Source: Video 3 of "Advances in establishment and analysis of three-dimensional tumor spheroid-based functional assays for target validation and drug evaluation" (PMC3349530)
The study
The authors set up microplate assays based on three-dimensional tumor spheroids, covering growth, migration, invasion and coculture with other tissue, and use them to test targeted anticancer agents.

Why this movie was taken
It is a drug test in the confrontation coculture assay. One day 4 spheroid of human U-87 MG glioblastoma cells expressing GFP is placed with one day 7 embryoid body, made from mouse R1 embryonic stem cells, in a round-bottomed ultra-low attachment well. Left panel, labelled "Hsp90 inhibitor": 17-AAG, 5 µM, added when coculture began. Right panel, labelled "Untreated": vehicle control. The images are greyscale; the GFP signal marks the tumor cells, and the embryoid body is not said to carry a label. Inverted microscope, imaged over 40 h, probably hourly (the interval is given for the timelapse method in general). No clock or scale bar is visible in the frames supplied, and how the file's frames map onto the 40 h is unsure.

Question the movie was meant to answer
How do the GFP tumor cells behave relative to the embryoid body over time, with and without the HSP90 inhibitor?

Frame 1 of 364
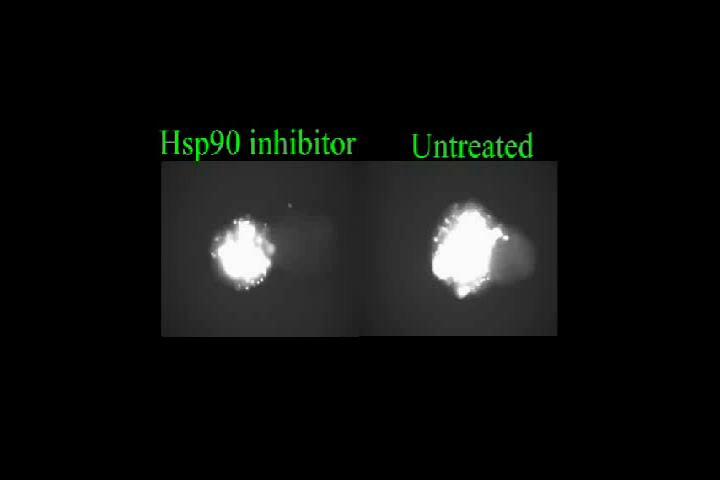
Two living tissues share each well: a spheroid of human U-87 MG glioblastoma cells, reported by GFP, and an unlabelled mouse embryoid body, a ball of differentiating stem cells standing in for normal tissue. Because the well floor is non-adhesive, the tumor cells' main footholds are each other and the embryoid body. Invading it would require them to loosen from neighbours, grip its cells and matrix, and pull themselves forward with actomyosin. Glioblastoma cells are known to drive this through receptor kinases, AKT and FAK, many of which need the chaperone HSP90 to stay folded. 17-AAG blocks HSP90's ATP pocket, so those clients should be degraded over hours to days; in U-87 MG cells it lowered AKT kinase activity to about 60% by 48 h (PMC3763420). The movie tests whether invasion then fails.

Here both tumors are largely coherent masses with loose single cells or small clusters around their rims. The untreated tumor presses broadly against its embryoid body, and a short tongue of GFP cells extends along the upper edge of the contact, possibly spreading cells or just uneven packing. The treated tumor is smaller and rounder beside a barely visible embryoid body, so contact is less certain. The untreated embryoid body glows above background although it carries no label, most simply because its tissue scatters tumor light. One image does not say how long the drug has acted, so no difference can yet be credited to it, and saturated GFP hides cells inside the tumors.

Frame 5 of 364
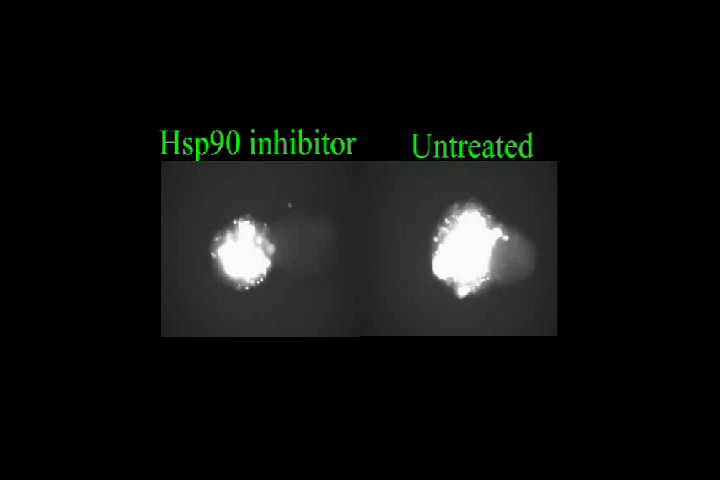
Neither coculture visibly changed over this interval. In the untreated well, the GFP tumor cells at the tip of the tongue hold the same place on the embryoid body's edge, and the loose cells around both tumors keep their positions and outlines.

These frames hold one and the same image, with no real difference between them in either well, so they say nothing about motility, GFP turnover or the drug. Stillness here is therefore not evidence that the cells are immobile, nor that HSP90 clients are still intact. The tongue remains a feature of unknown origin, with no evidence yet that its cells are advancing.

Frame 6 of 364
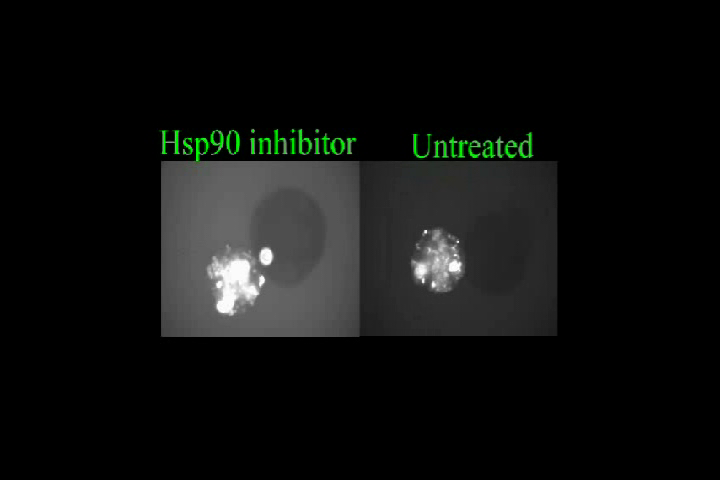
Neither coculture could have made this change by living through it. Between two consecutive frames the untreated tumor goes from a large, saturated mass pressed against its embryoid body to a smaller, rounder, dimmer spheroid, while the treated tumor and embryoid body both take new shapes and positions. Cell migration, death or GFP turnover would need hours, so this is almost certainly a cut between time points. The opening view, including the tongue, may be a later state shown as a preview, and this may be where the series begins.

Here the untreated GFP cells form a compact spheroid beside the embryoid body's faint shadow, with no clear GFP signal inside it. The treated tumor is more irregular, and one bright cluster sits apart at its embryoid body's edge. That cluster may have been shed or carried over during transfer, so it is not evidence of invasion or of a drug effect. The background in the treated well is now about twice that in the untreated well, so its embryoid body stands out as a dark silhouette; brightness cannot be compared directly between the two wells.

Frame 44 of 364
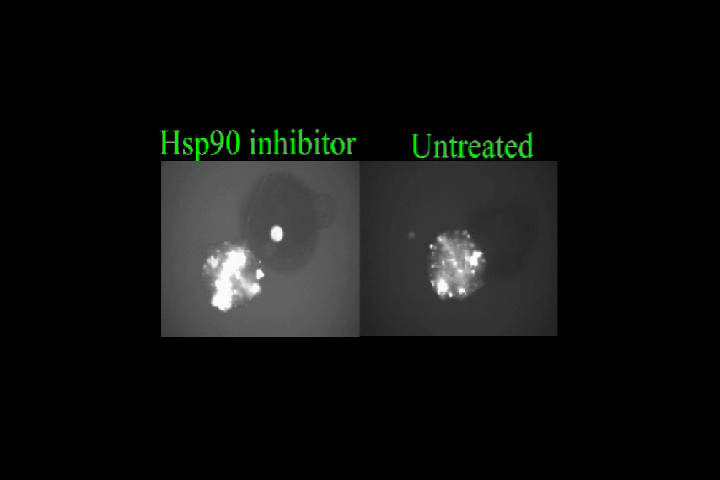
The untreated glioblastoma spheroid is engaging its embryoid body as a cohesive mass: the GFP cells drift to close the gap, mostly in the first part of the interval, then bulge on the facing side around a bright cluster. The spheroid widens only slightly, and no GFP cells clearly cross into the embryoid body. Settling in the round-bottomed well could bring the tissues together, after which cadherin and integrin contacts would probably hold them.

The treated tumor also abuts its embryoid body, so the inhibitor has not visibly prevented contact. Its irregular outline fills in a little, with a slightly larger rather than smaller area, as cohesive cells rearranging or the spheroid turning would produce. Its detached cluster shifts from the embryoid body's edge to overlie it, mostly late in the interval, while staying compact. Rolling or passive carriage explains this better than invasion. The treated embryoid body grows a translucent bulge on its far side, probably a fluid-filled cyst such as differentiating embryoid bodies are known to form, suggesting it remains physiologically active. These gradual changes support frame 6 as the series' start.

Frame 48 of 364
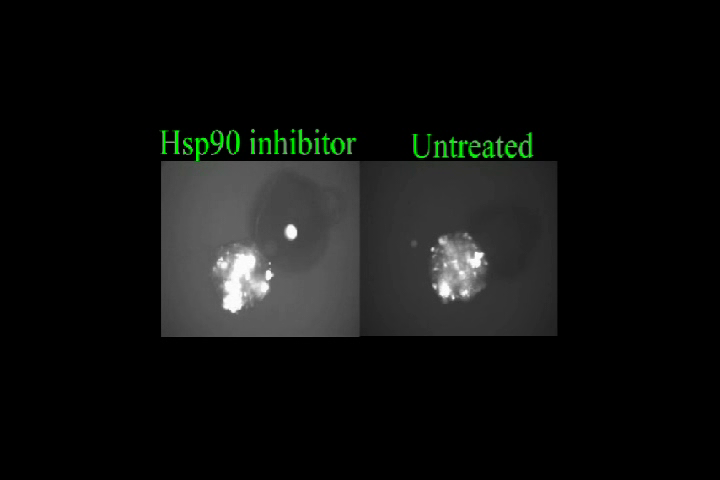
The whole treated coculture is jolted rather than moving by its own cells. Tumor, embryoid body and overlying GFP cluster all shift one way together, hold, then come back and end displaced sideways by a similar amount. Crawling cells would not reverse in unison, so displacement of the well or flow of medium is the likeliest cause; the tissues stay in contact throughout, which is compatible with adhesion but does not test it. The cluster ends slightly displaced relative to the tumor but remains compact and sends out no cells, which fits a small roll of the embryoid body better than invasion. Inside the tumor the GFP-bright column becomes a little more broken, probably through modest turning or cell rearrangement, with no clear loss of tumor mass.

The untreated spheroid fills out on its lower side and becomes slightly rounder, as cohesive tissue does under cell–cell tension, yet no GFP cells clearly enter its embryoid body. A dim free particle moves independently of it, so local fluid motion is likely.

Change comes in two steps separated by a still hold, so each image lasts about three frames. Neither well yet separates drug from control.

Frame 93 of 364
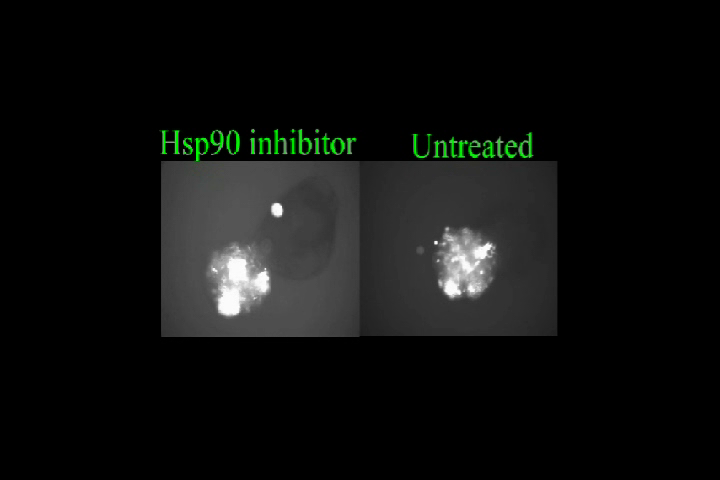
The untreated glioblastoma cells begin to work the side facing the embryoid body: the bright GFP cluster there loosens into a ragged, short-spiked edge while the opposite rim changes less. This probably reflects cells extending processes and gripping their neighbour, the first plausible hint of engagement beyond simple contact. The embryoid body has become almost invisible, however, so entry into it cannot be confirmed, and the tumor's slight shift that way is shared by a nearby free particle.

The treated cells remain cohesive but mobile enough to rearrange. The GFP-bright column separates into two compact masses, and two small groups on the rim nearest the embryoid body draw together into one, with no clear advance into that tissue. Continued adhesion and cortical tension could do this, as could turning of the spheroid. The separate cluster moves abruptly to the embryoid body's margin, then stays nearby, as that tissue changes outline and its cyst-like bulge becomes less distinct. Rotation explains both better than migration and cyst collapse.

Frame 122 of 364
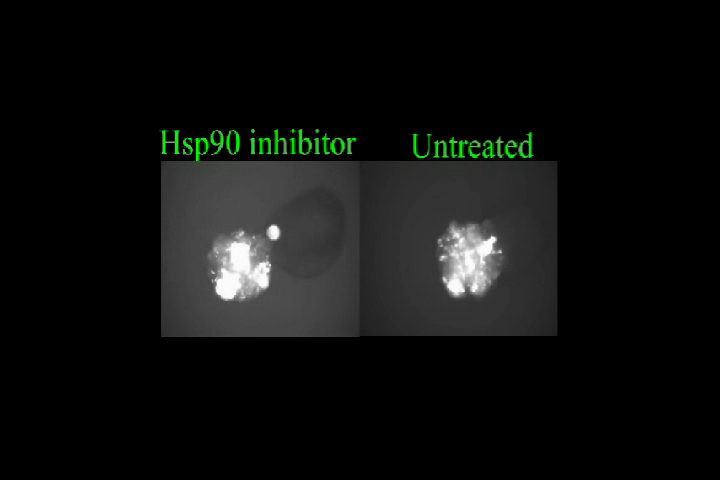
The treated tumor is rearranging into a squarer spheroid. Its lower GFP-bright mass, which had jutted from the rim, draws steadily in toward the central mass, shortening the distance between them by about a tenth, although the tumor's outline does not shrink in area. Continued cell–cell adhesion and cortical tension could do this, so any HSP90 client loss has not visibly abolished cohesion; a tilt of the spheroid would look similar. The tumor moves up alongside its embryoid body, which becomes pear-shaped and tapers toward their junction. The separate cluster travels down that tapering margin to the junction, mostly in one run near mid-interval, then slows. The cluster stays compact, so rolling or carriage by the reshaping tissue still fits better than crawling.

The untreated tumor keeps its ragged edge toward the embryoid body: the bright cluster there stretches outward, and small GFP points and dimmer tissue bulge beyond it. The spheroid widens only slightly and also shifts that way, so this favours local process extension or cell loosening, but does not show invasion. Treated cells show no comparable outward front, though one pair of wells cannot assign that difference to the drug.

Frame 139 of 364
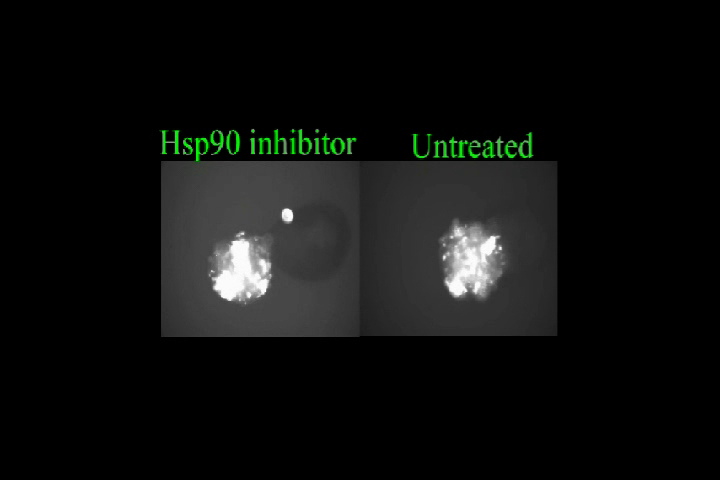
The treated embryoid body is probably turning and carrying the separate GFP cluster with it. The cluster reverses course, leaving the tumor junction and travelling back along the embryoid body's upper margin, while that tissue rounds up from its pear shape and settles slightly the opposite way. The cluster moves in several steps over the first two-thirds of the interval and then stops, as the embryoid body slows too. Such a reversal, with the cluster still compact and shedding no cells, strengthens the case for rolling or carriage over crawling.

The treated tumor continues to consolidate: its central GFP-bright mass lengthens and joins the lower mass, and the group on the side facing the embryoid body draws down toward them, rounding the base. Cohesive cells merging under cortical tension would do this, though a turning spheroid could also overlap separate masses in projection. No cells spread from it into the embryoid body.

The untreated tumor shifts slightly toward its nearly invisible embryoid body and keeps its ragged facing edge. Because its far rim moves too, this is mostly displacement rather than new invasion.

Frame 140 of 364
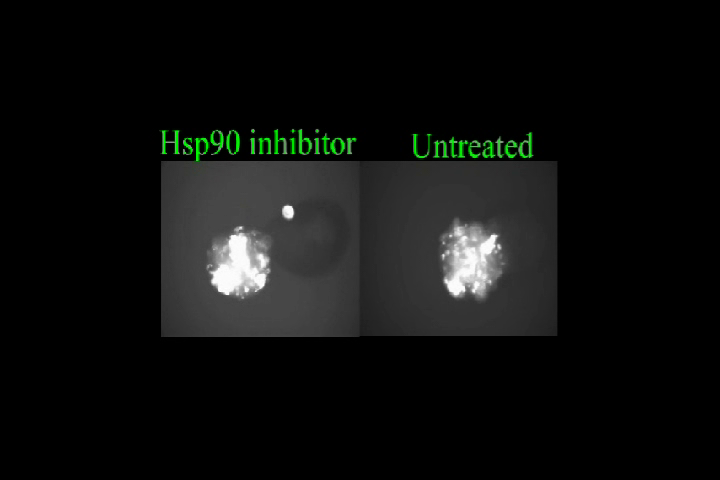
The treated tumor and embryoid body move together as a joined pair: both shift by about the same small distance in the same direction, in a single step, and stay in contact. Cells crawling independently would not carry two whole tissues equally, so this is most likely passive drift of the pair or a small stage offset. It is consistent with adhesion but does not prove it.

The separate GFP cluster follows most of this movement and lags slightly, ending a little farther along the embryoid body's margin. It is still compact and sheds no cells, which again suits carriage with slight rolling. Inside the tumor the GFP-bright masses keep their arrangement. A few loose cells on its rim change outline, probably by local shape change or turning, and none enter the embryoid body.

The untreated tumor stays in place and its ragged facing edge changes only in fine detail, so this step adds no evidence of invasion or of a drug effect.

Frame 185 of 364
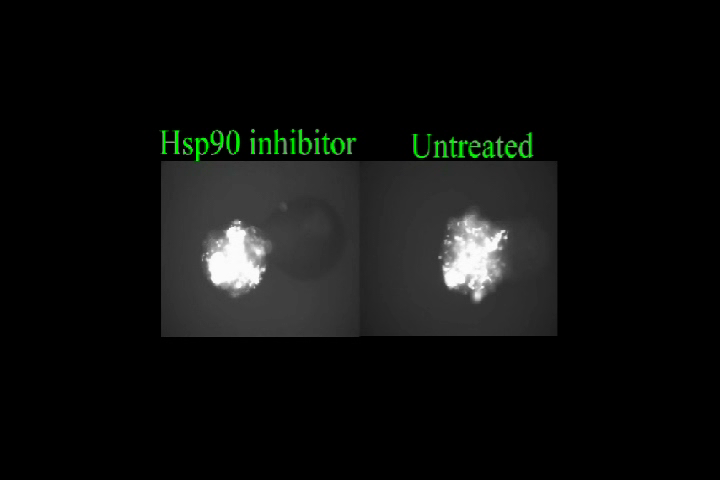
The separate GFP body beside the treated embryoid body abruptly loses its fluorescence early in the interval, leaving a dim, similarly sized ghost in place. The treated tumor keeps its signal, so this was local. Membrane rupture and leakage of soluble GFP is the likeliest cause, since slow shutdown of expression would fade it gradually. Such all-at-once loss makes me doubt my term "cluster": it may have been one large or fused cell. HSP90 inhibition can kill tumor cells, but one event cannot be credited to the drug.

The treated tumor stays compact; its GFP-bright masses merge further at the base, and no cells spread into the embryoid body.

The untreated tumor loosens and extends. Its facing GFP arm gradually stretches into a thinner, spiked process toward the embryoid body's faint margin, and lobes push out above and below, while its far side stays nearly fixed. This supports active protrusion or local cell spreading better than drift, though overlap cannot prove entry into the tissue.

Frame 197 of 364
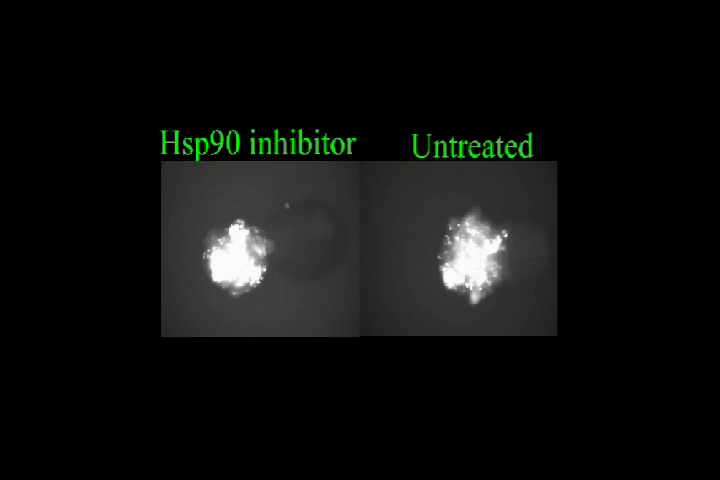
The untreated glioblastoma cells hold their forward position rather than advancing. The tip of the GFP arm stays in the same place beside the embryoid body, but the arm behind it shortens and thickens, leaving one or two small GFP points nearly separate at the end by mid-interval. A leading cell could be gripping its neighbour while the cells behind pull back under actomyosin tension; a thin process dropping out of focus, or a shed fragment, would look much the same. The core GFP masses merge, probably as cells repack or overlap. No GFP signal moves on into the embryoid body's faint dome.

Beside the treated embryoid body, the dim ghost shrinks early to a small, sharper spot and then persists. A collapsing remnant would fit my reading of cell death, though turning or refocusing could contribute. The treated tumor keeps its compact form and contact with the embryoid body, and sends no cells outward.

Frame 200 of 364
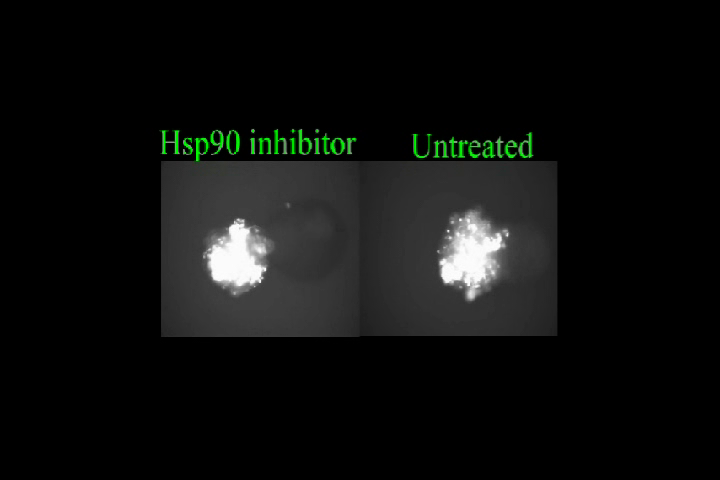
The untreated tumor rocks as one mechanically coherent body, rather than its cells crawling. The whole GFP mass drops by roughly a tenth of its length, holds there, then swings back past its starting place by a few hundredths of its length, with its arm and lower lobe carried along nearly unchanged. Migrating glioblastoma cells would be unlikely to reverse in unison, so an outside disturbance is the better explanation. The embryoid body's faint glow moves the same way and back, but less than half as far, so this is not only a displacement of the whole well. It suggests that the spheroid pivots against a neighbour it touches or is attached to, which is compatible with adhesion but does not show that individual leading cells grip it.

After the return, the GFP points at the arm's tip are slightly rearranged but still beside the main arm, which fits small shape changes or turning. No signal advances into the embryoid body.

The treated tumor keeps its compact form and contact. Only a dim lobe facing the embryoid body changes outline, while the small remnant persists, a little fainter. Neither change shows invasion or further cell death.

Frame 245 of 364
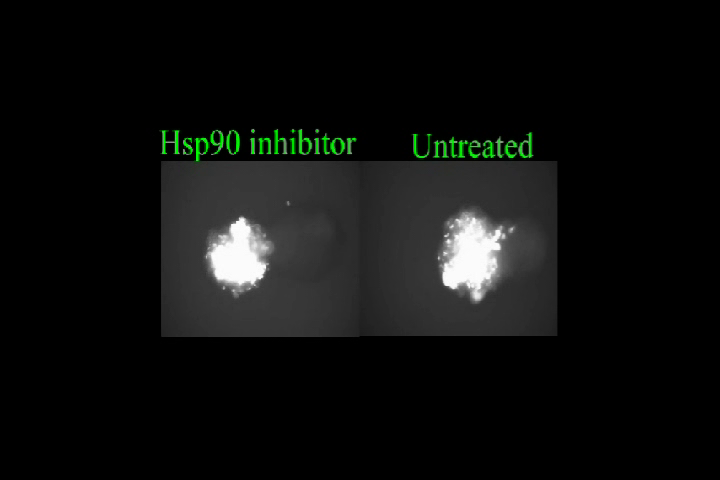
The untreated glioblastoma cells resume their advance along the embryoid body. The GFP points at the arm's tip move outward over its upper edge by about a tenth of the tumor's width, starting in the first third and gaining the rest in small steps, and spread into a short, broken chain, while the arm's base and the tumor's far rim stay nearly fixed. The embryoid body's outer margin meanwhile draws slightly toward the tumor, opposite to the cells. Whole-spheroid drift would not do this, so leading cells are probably gripping the embryoid body and pulling forward, loosening from those behind. This weakens the shed-fragment explanation from frame 197, though a stretching process visible only in its brighter parts remains possible. Projection cannot tell crawling over the surface from entry. A faint haze grows along the contact below the arm; it could be deeper GFP cells or scattered light from the brighter, merging core. The treated embryoid body develops a weaker haze beside its tumor, where no cells are seen leaving, which favours scatter.

The treated tumor sends out no comparable chain. Its lower bright mass becomes smoother and its dim outer rim narrows slightly, so it stays cohesive. Its embryoid body looks fainter because the well's background has dimmed to nearly match it, not because tissue is lost. The contrast fits HSP90-dependent motility, but one pair of wells cannot prove it.

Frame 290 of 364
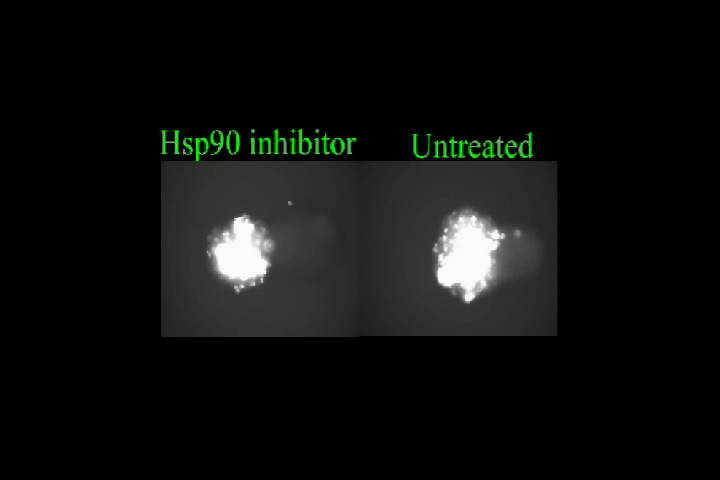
A leading untreated tumor cell, or small group, is separating from the cells behind it on the embryoid body. The outermost GFP point moves outward early by about a tenth of the tumor's width, then largely holds, and its distance to the arm's tip, centre to centre, grows by about half. The leader's early move is its own, because the arm barely advances at that time; this suggests it grips the embryoid body. The later withdrawal of the arm is different: the whole tumor, including its far rim, shifts away from the embryoid body by a similar amount, so followers need not be retracting by their own actomyosin tension. The leader staying in place as the tumor shifts still suggests it is anchored to the embryoid body rather than to its neighbours. Detachment and passive carriage remain possible. The leader also becomes dimmer and rounder, which could mean it is moving deeper and out of focus, or that it is losing GFP, so entry is not proven. The embryoid body's glow strengthens broadly, which looks more like scattered tumor light than resolved invading cells. The tumor's lower lobe swings away from the embryoid body as the core masses merge, probably through repacking or slight turning.

The treated tumor stays compact and sends out no cells; its rim changes only in local detail, and the small remnant persists. The contrast continues to fit reduced motility under HSP90 inhibition.

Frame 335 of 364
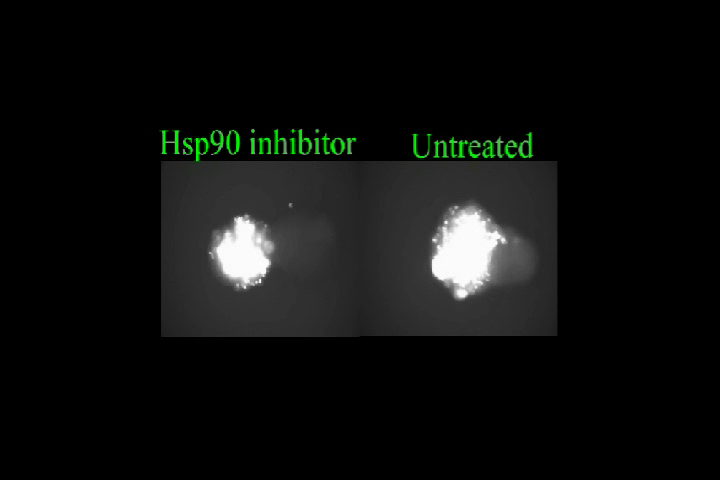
The untreated tumor's separated leader blurs and fades on its embryoid body. Over the first half its GFP signal spreads into a larger, dimmer smudge and becomes barely detectable. It also moves, but by about as much as the embryoid body's upper margin, just inside which it lies, as that tissue rounds and draws in toward the tumor; so it is probably being carried while attached rather than crawling. A bright point that widens as it dims suggests a cell moving out of focus, deeper into or behind the tissue, while slow death or GFP decline would also dim it. This gradual loss differs from the abrupt GFP loss beside the treated embryoid body, so rupture is less likely; entry remains unproven.

Behind it, another cell or small group protrudes from the arm's tip later in the interval, and the arm ends as a thinner process on the embryoid body's shoulder, so the tumor still has an active edge. The tumor also broadens, while less of the embryoid body remains exposed and it glows about half as strongly again. That glow could include out-of-focus invading cells, but scattered light from the saturated tumor explains it too, because the treated embryoid body also brightens on its tumor side without any cells seen entering it.

The treated tumor tightens slightly at its base and sends out no comparable process, so the contrast persists.

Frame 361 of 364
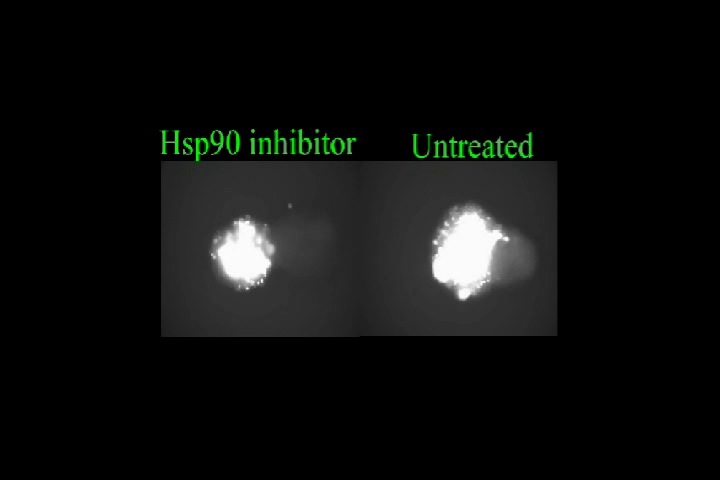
The untreated tumor keeps a small working front on its embryoid body: the GFP cell or group at the arm's tip shifts slightly outward and gathers into a compact bright point, while the link behind it thins. This resembles the earlier pattern of a leader holding and followers lagging, though the advance is short and could still be over the surface. The earlier leader's smudge is no longer distinct. The embryoid body's glow is strongest beside the contact and fades outward, as it does more weakly in the treated embryoid body, which fits scattered tumor light, though deeper invading cells could add to it. The core masses merge further, and the lower lobe swings back slightly, probably through repacking or turning.

The treated tumor becomes slightly rounder and its brightest core shrinks a little while the untreated core keeps growing. It sends out no process, consistent with cohesion persisting while motility is reduced.

The opening view closely resembles this state in both wells, so it was probably the endpoint, shown first.

